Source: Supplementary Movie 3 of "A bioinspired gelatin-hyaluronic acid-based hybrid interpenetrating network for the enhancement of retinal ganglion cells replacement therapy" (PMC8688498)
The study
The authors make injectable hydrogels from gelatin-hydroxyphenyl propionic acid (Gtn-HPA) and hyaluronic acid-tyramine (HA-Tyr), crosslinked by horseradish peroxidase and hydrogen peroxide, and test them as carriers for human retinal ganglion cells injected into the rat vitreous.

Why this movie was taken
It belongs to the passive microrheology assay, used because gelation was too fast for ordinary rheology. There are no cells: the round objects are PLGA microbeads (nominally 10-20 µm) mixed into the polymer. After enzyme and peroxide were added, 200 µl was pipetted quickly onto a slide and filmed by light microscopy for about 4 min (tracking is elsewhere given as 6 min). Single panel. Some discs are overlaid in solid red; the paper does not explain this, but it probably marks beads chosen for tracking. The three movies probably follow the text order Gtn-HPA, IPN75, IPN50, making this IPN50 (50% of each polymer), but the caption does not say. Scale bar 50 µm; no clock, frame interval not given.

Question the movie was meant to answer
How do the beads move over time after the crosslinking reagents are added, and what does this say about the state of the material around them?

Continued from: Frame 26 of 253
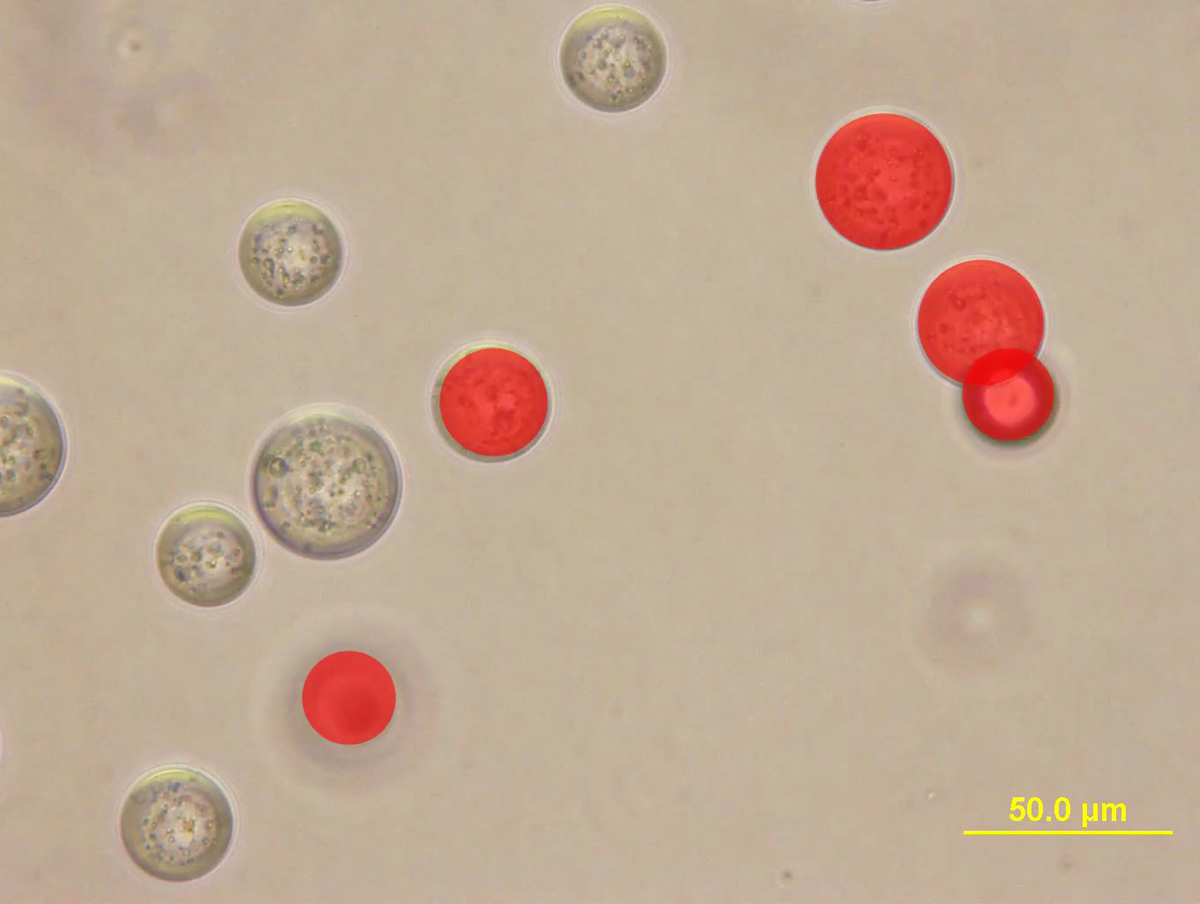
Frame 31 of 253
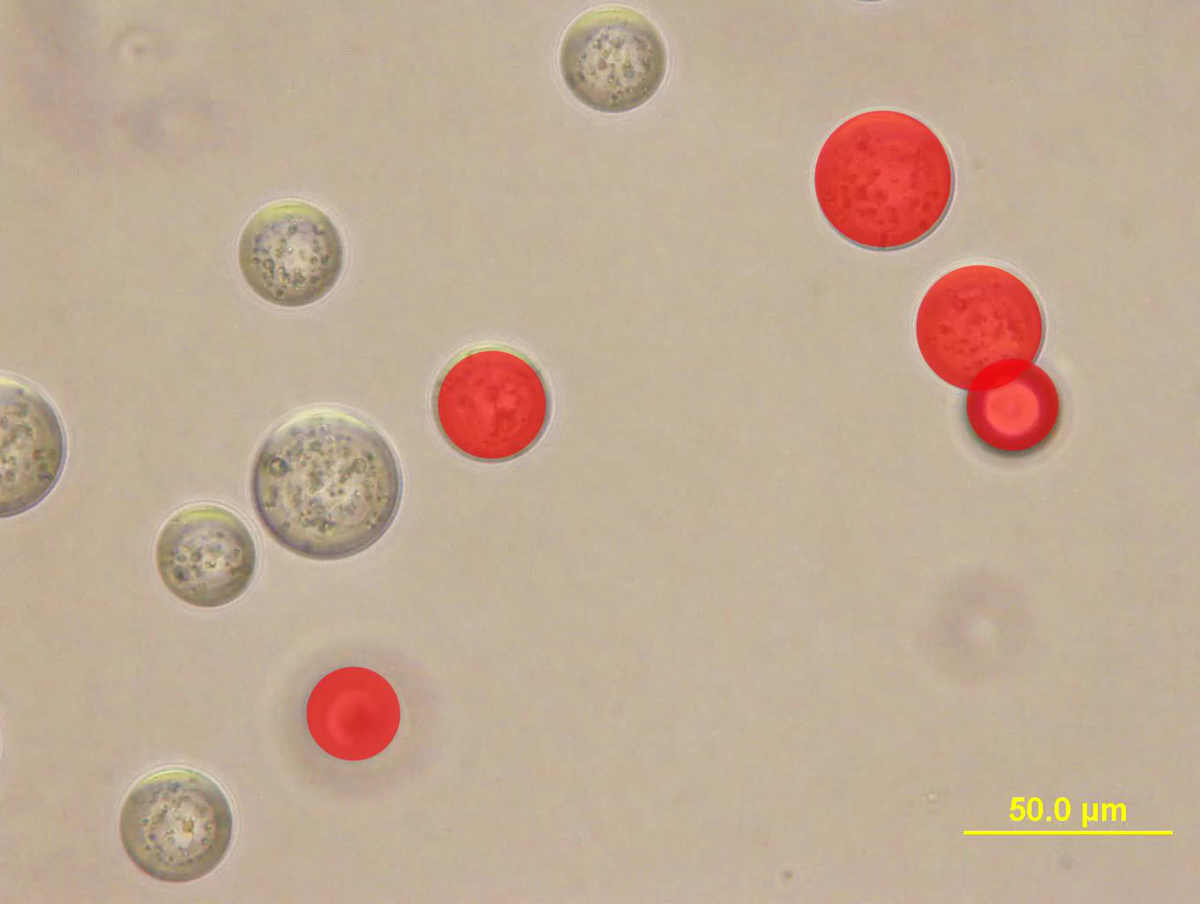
The mixture still yields over its depth, with flow slightly easier than in the last interval. The faint ringed bead advances about 3 µm on its usual heading, roughly three-quarters of its previous five-frame distance. The smaller bead of the overlapping pair slides about 2.5 µm, reduced by about the same fraction.

Such a proportional drop at two separate places is what uneven frame timing would give, and two of the five steps are very small. A real, slight fall in flow would look the same. Rising viscosity as phenol coupling links the chains is possible, but so small a change does not call for it.

The smaller bead still moves away from its slower partner, either in shear or by rolling off it, which argues against full gelation there. The unmarked focused beads remain still. The tracker over the broad shadow moves almost 4 µm, mostly catching up with a core that shifts less, so it exaggerates local mobility.

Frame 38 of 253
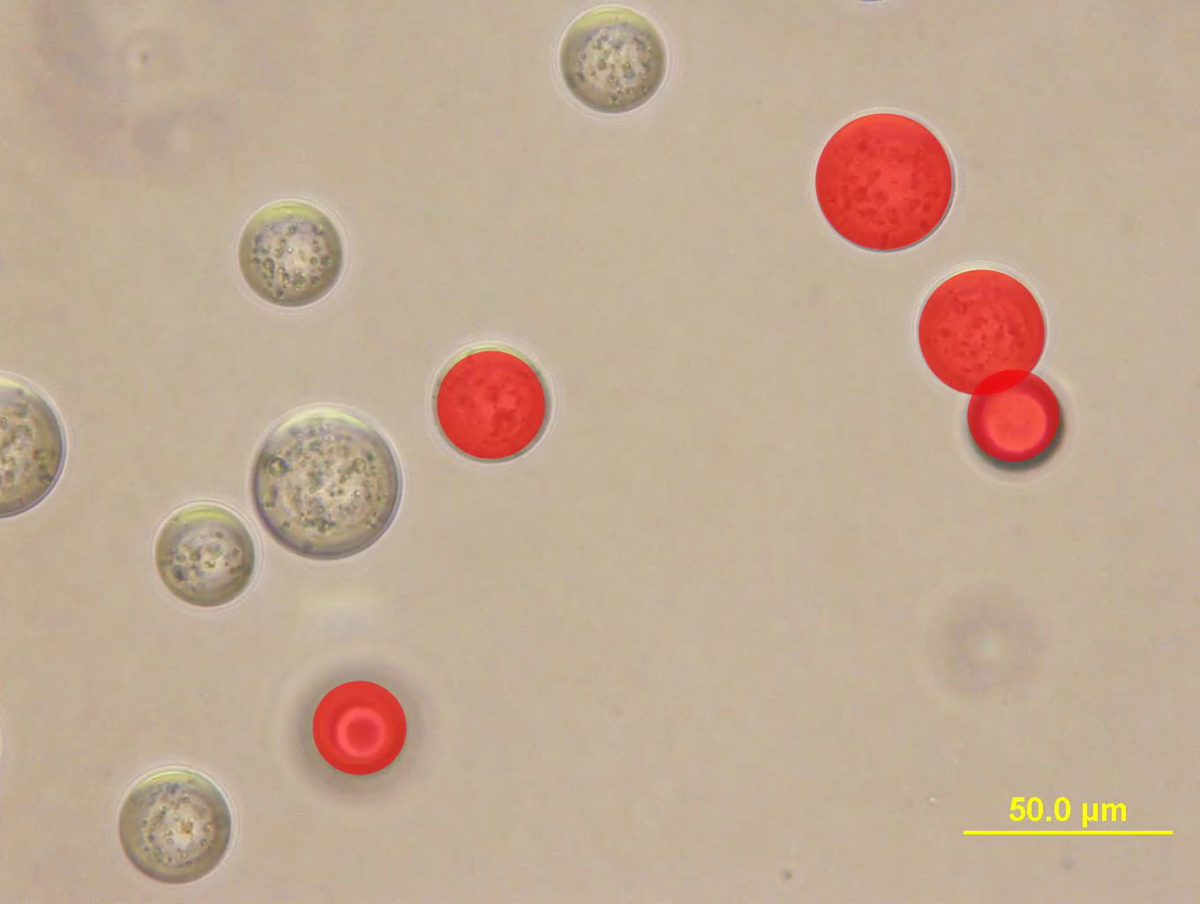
The mixture is still liquid enough for a bead to sink through it, so crosslinking has not yet formed a network that can hold beads at that height. The broad shadow contracts, and a bright central ring resolves inside it. Because the focused beads keep their sharpness, the bead itself is probably moving toward the focal plane. Its core drifts only about 2 µm with the flow, while its marker jumps further.

The sideways flow is steady compared with the last interval. The faint ringed bead travels about 4.5 µm in seven frames, and the smaller bead of the overlapping pair about 3 µm; both paces match those at frame 31 and are roughly four-fifths of those at frame 26. If phenol coupling is raising the viscosity, it has not slowed the flow any further here.

The smaller bead still outpaces its partner, and the unmarked focused beads stay still, so the material yields between these beads while contact with the glass or local gel may hold the rest.

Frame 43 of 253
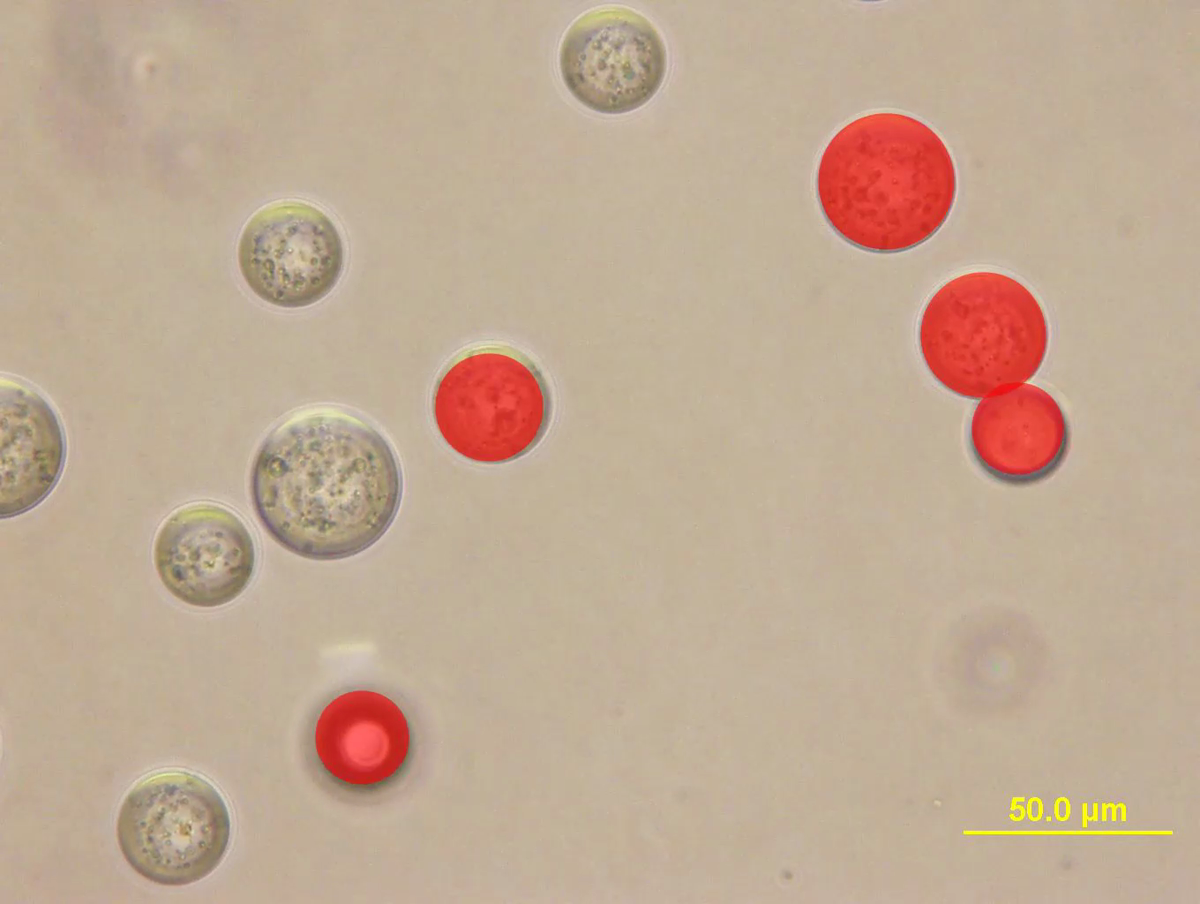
The mixture is still fluid, and the slowdown I suggested at frames 31 and 38 has not held. The faint ringed bead drifts about 4.5 µm in five frames and the smaller bead of the overlapping pair about 3 µm, both near their frame 26 pace, so that easing was probably uneven frame timing rather than rising viscosity. The pair's larger bead shifts less than 1 µm, so the material between them keeps shearing instead of behaving as one elastic network.

Settling is now clearer at two places. The smaller bead's dark rim thins and its inner texture emerges, while the broad shadow's central ring fills into a bright spot and its halo shrinks. Both beads are probably sinking toward the focal plane, where the other focused beads barely move. If the illumination is oblique, some of their sideways drift could be apparent motion caused by sinking, but either movement requires a yielding medium. Phenol coupling may have begun, but it has not yet arrested these beads.

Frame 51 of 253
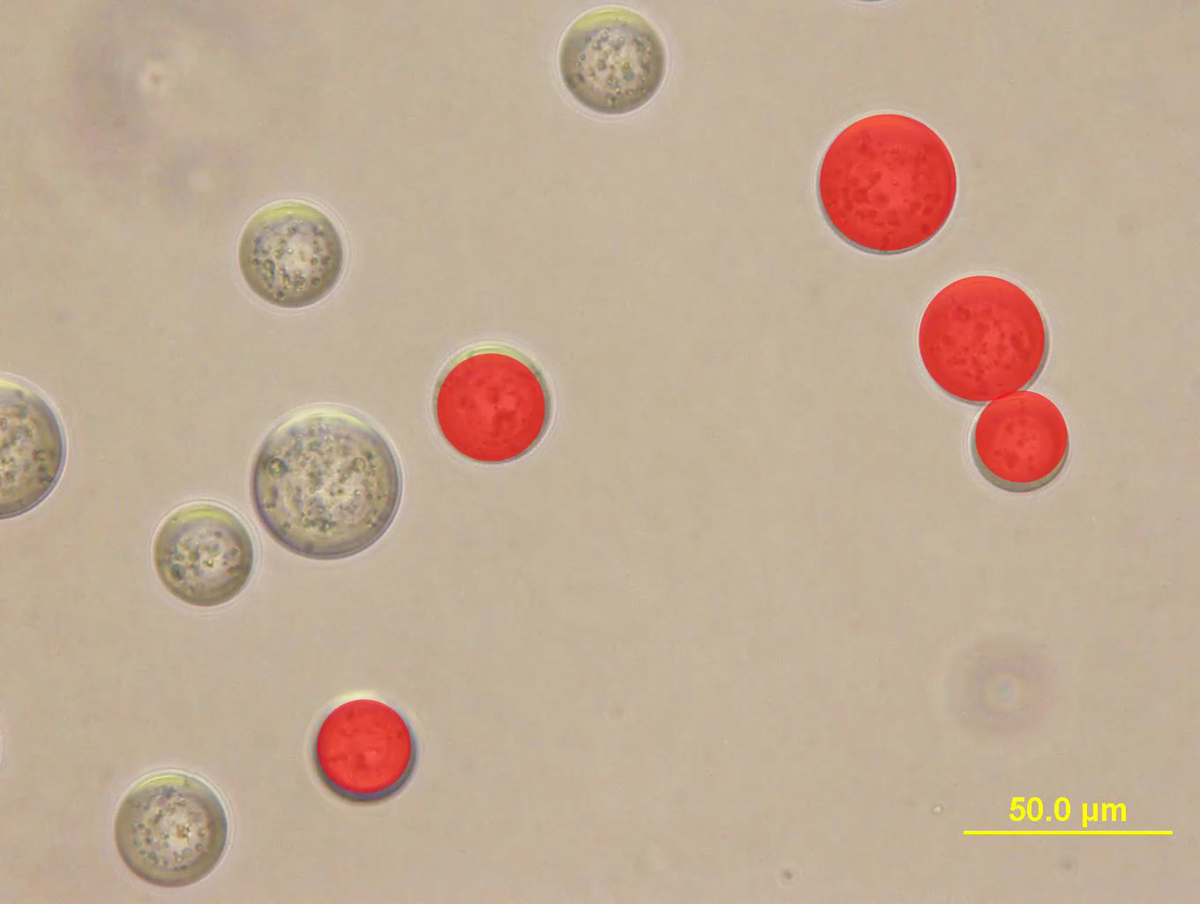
The mixture is still liquid: a bead has sunk through it into focus. The former broad shadow resolves into a textured bead about 24 µm across, while its detached bright patch closes onto the rim. This strongly supports my reading of settling. The patch's closure also fits oblique illumination, so some of this bead's apparent sideways drift, only about 2-3 µm here, could come from sinking.

That explanation suits the faint ringed bead less well: it travels about 6 µm while its blur hardly changes, so it is probably carried by real flow above, at close to its earlier pace. The overlapping pair's smaller bead also sharpens and slows, covering about 2 µm in eight frames. With the ringed bead undiminished, drag near the glass explains this better than bulk gelation.

The focused bead nearest the settler shifts about 0.6 µm away from it. Liquid displaced by the descending bead could push it, which would mean it is not locked in a network, but the shift is small.

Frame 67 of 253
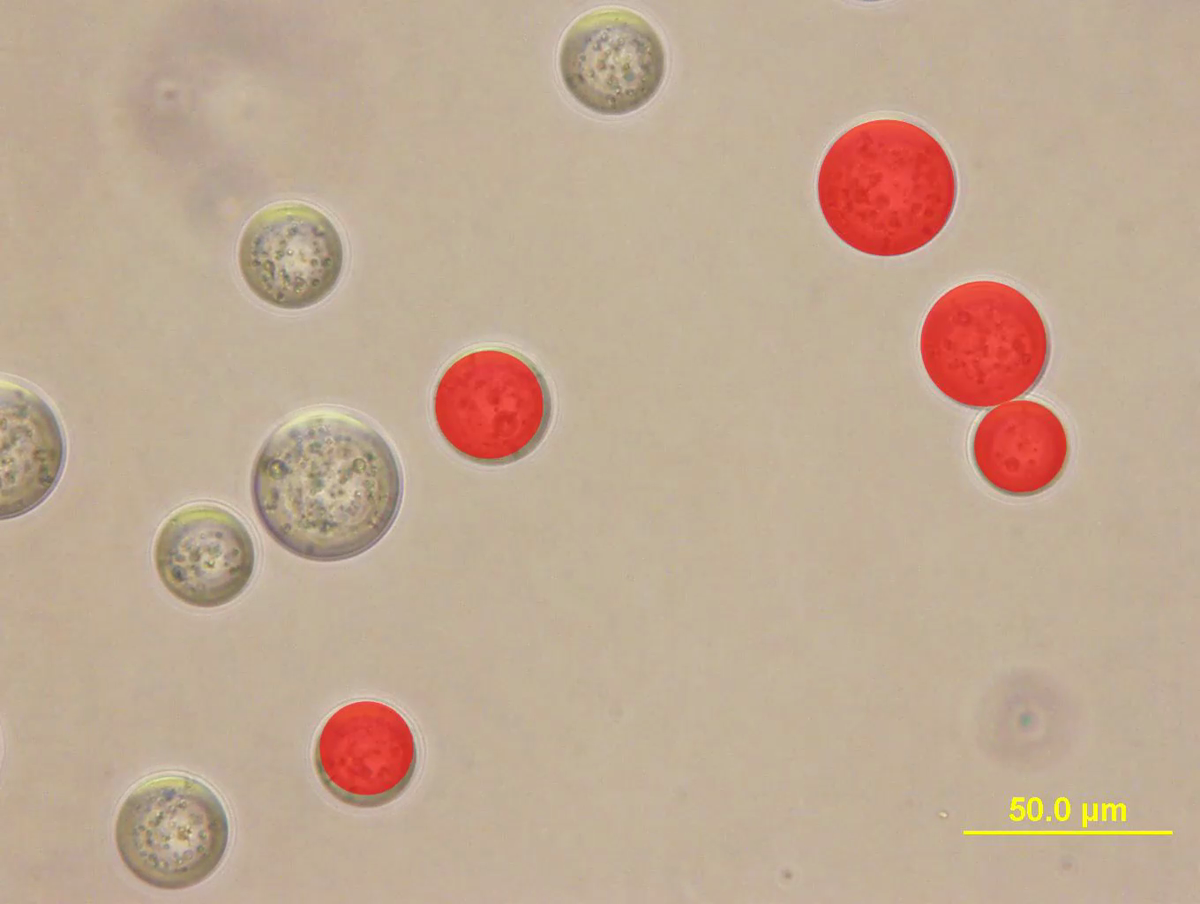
The upper mixture is still liquid, although its flow is probably weakening. The faint ringed bead travels about 9 µm in sixteen frames, roughly three-quarters of its previous pace, and the two blurred bodies at the upper left cover about 5 and 9 µm, also slower per frame than earlier. The longer interval averages out some uneven timing, but gradual thickening by phenol coupling cannot yet be separated from decaying flow or slow sinking.

The overlapping pair's smaller bead has nearly stopped beside its partner: its outline shifts less than 1 µm while its dark rim thins into sharp focus. Their centres are now about 25 µm apart, as expected for two touching spheres resting on one surface, so the smaller bead probably rolled down off the larger one. That weakens the pair as evidence for shear, though not for a yielding medium. The settled bead likewise moves under 1 µm. Both beads arrest on reaching the focal plane, which fits contact with the glass better than bulk gelation.

A small focused speck still drifts about 2 µm with the flow, suggesting that liquid near these beads also yields.

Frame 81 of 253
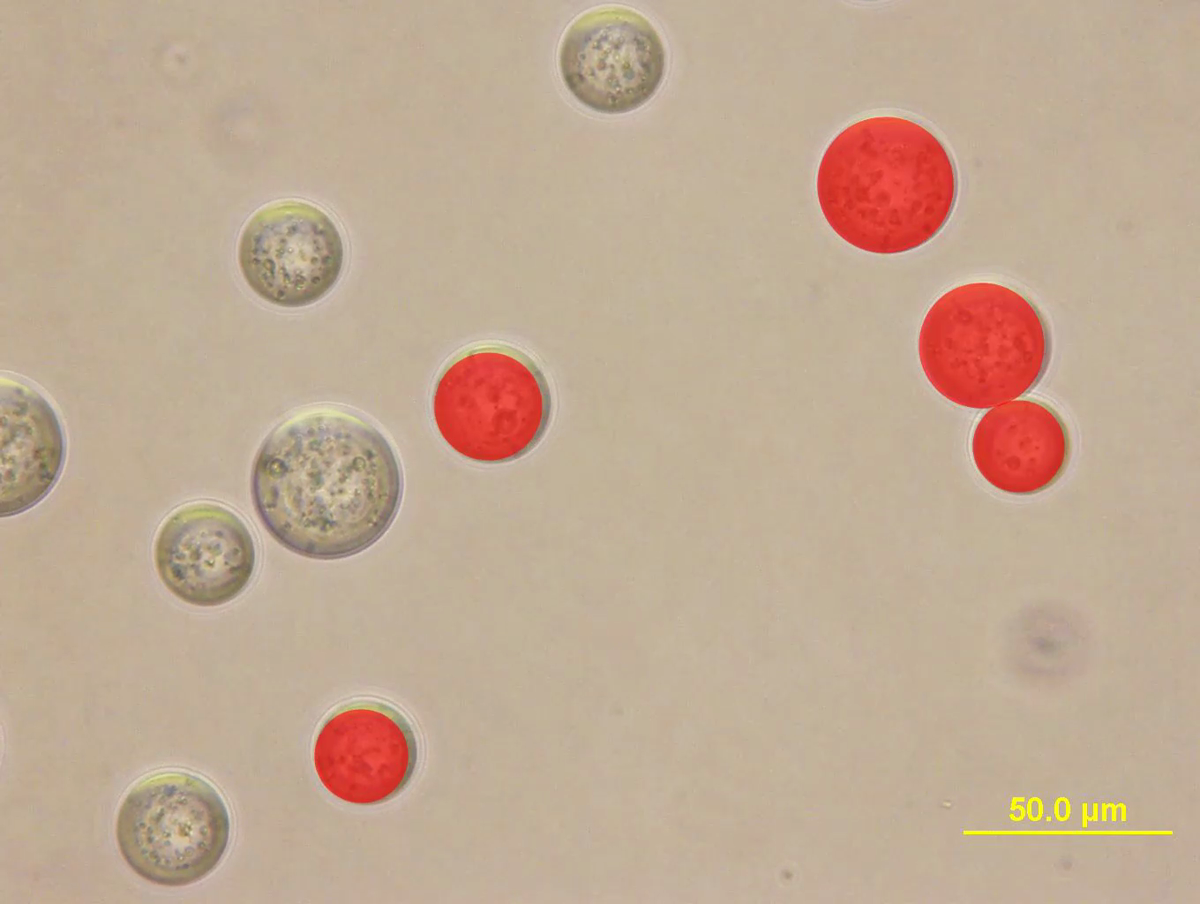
The flow in the upper mixture abruptly reverses, so the material there can still slide freely. Just after frame 68 the faint ringed bead is thrown back about 14 µm in three frames, smearing as it goes, and then drifts a further 5 µm the new way, settling to about 0.5 µm per frame. The small blurred spot and its broader neighbour at the upper left turn back with it, by about 11 and 18 µm overall, while the broad shadow beside them leaves the field.

A reversal this sudden, shared by separate bodies, is probably a jolt to the drop or slide; sinking or crosslinking would act more gradually. Elastic recoil of a weak network is possible, but the throw undoes less than a third of the earlier drift and the beads keep moving afterward instead of coming to rest. A liquid pushed the other way fits better. Since an outside push can reset the flow, my frame 67 suggestion that flow is fading says little about the polymer.

The focused beads shift together by only about 0.4-0.7 µm in the same direction, and the small focused speck reverses by 2-3 µm, so contact with the glass remains likelier than gelation. The settled bead's marker moves opposite to its outline, a tracking error.

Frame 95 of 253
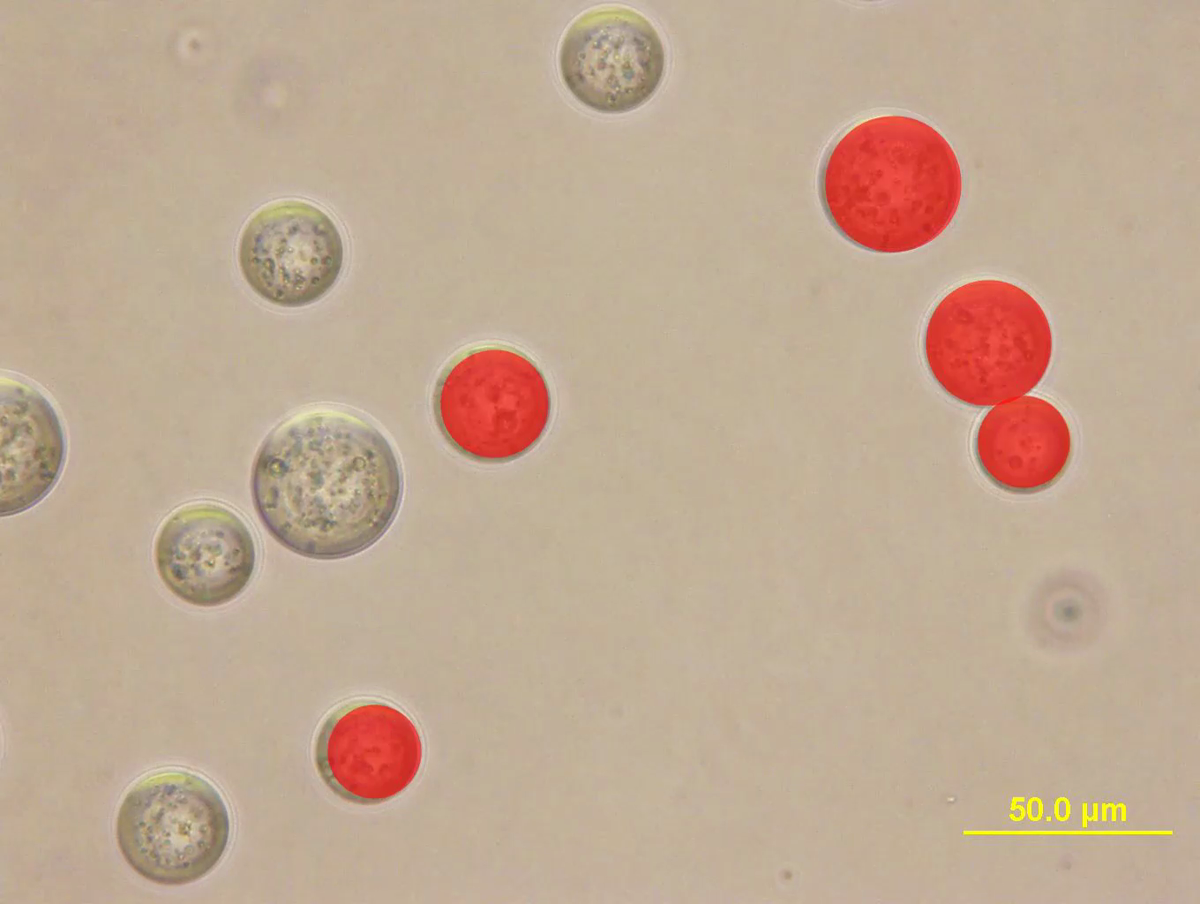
The material around the suspended beads is, for the first time, close to arrest, so a network may be forming at their heights. The faint ringed bead moves about 9-10 µm, still opposite to its original drift and turning partly sideways, but 7-8 µm of that comes within the first five frames; over the last seven it creeps only about 1.5 µm, well below its earlier pace. Both blurred bodies at the upper left show the same fast-then-slow course.

All three remain defocused, so contact with the glass, which explained the settled beads, does not readily explain this stop. The ringed bead's halo has narrowed, however, so it is probably sinking and may be reaching slower layers. Phenol coupling raising viscosity toward gelation would slow all three together. So would a second, smaller push dying out in a still-liquid drop, which resembles the burst after frame 68, so continued stillness is needed to decide.

The focused beads' outlines barely move. Their markers jump together by about 1-3 µm in the last step, which is tracking error rather than bead motion.

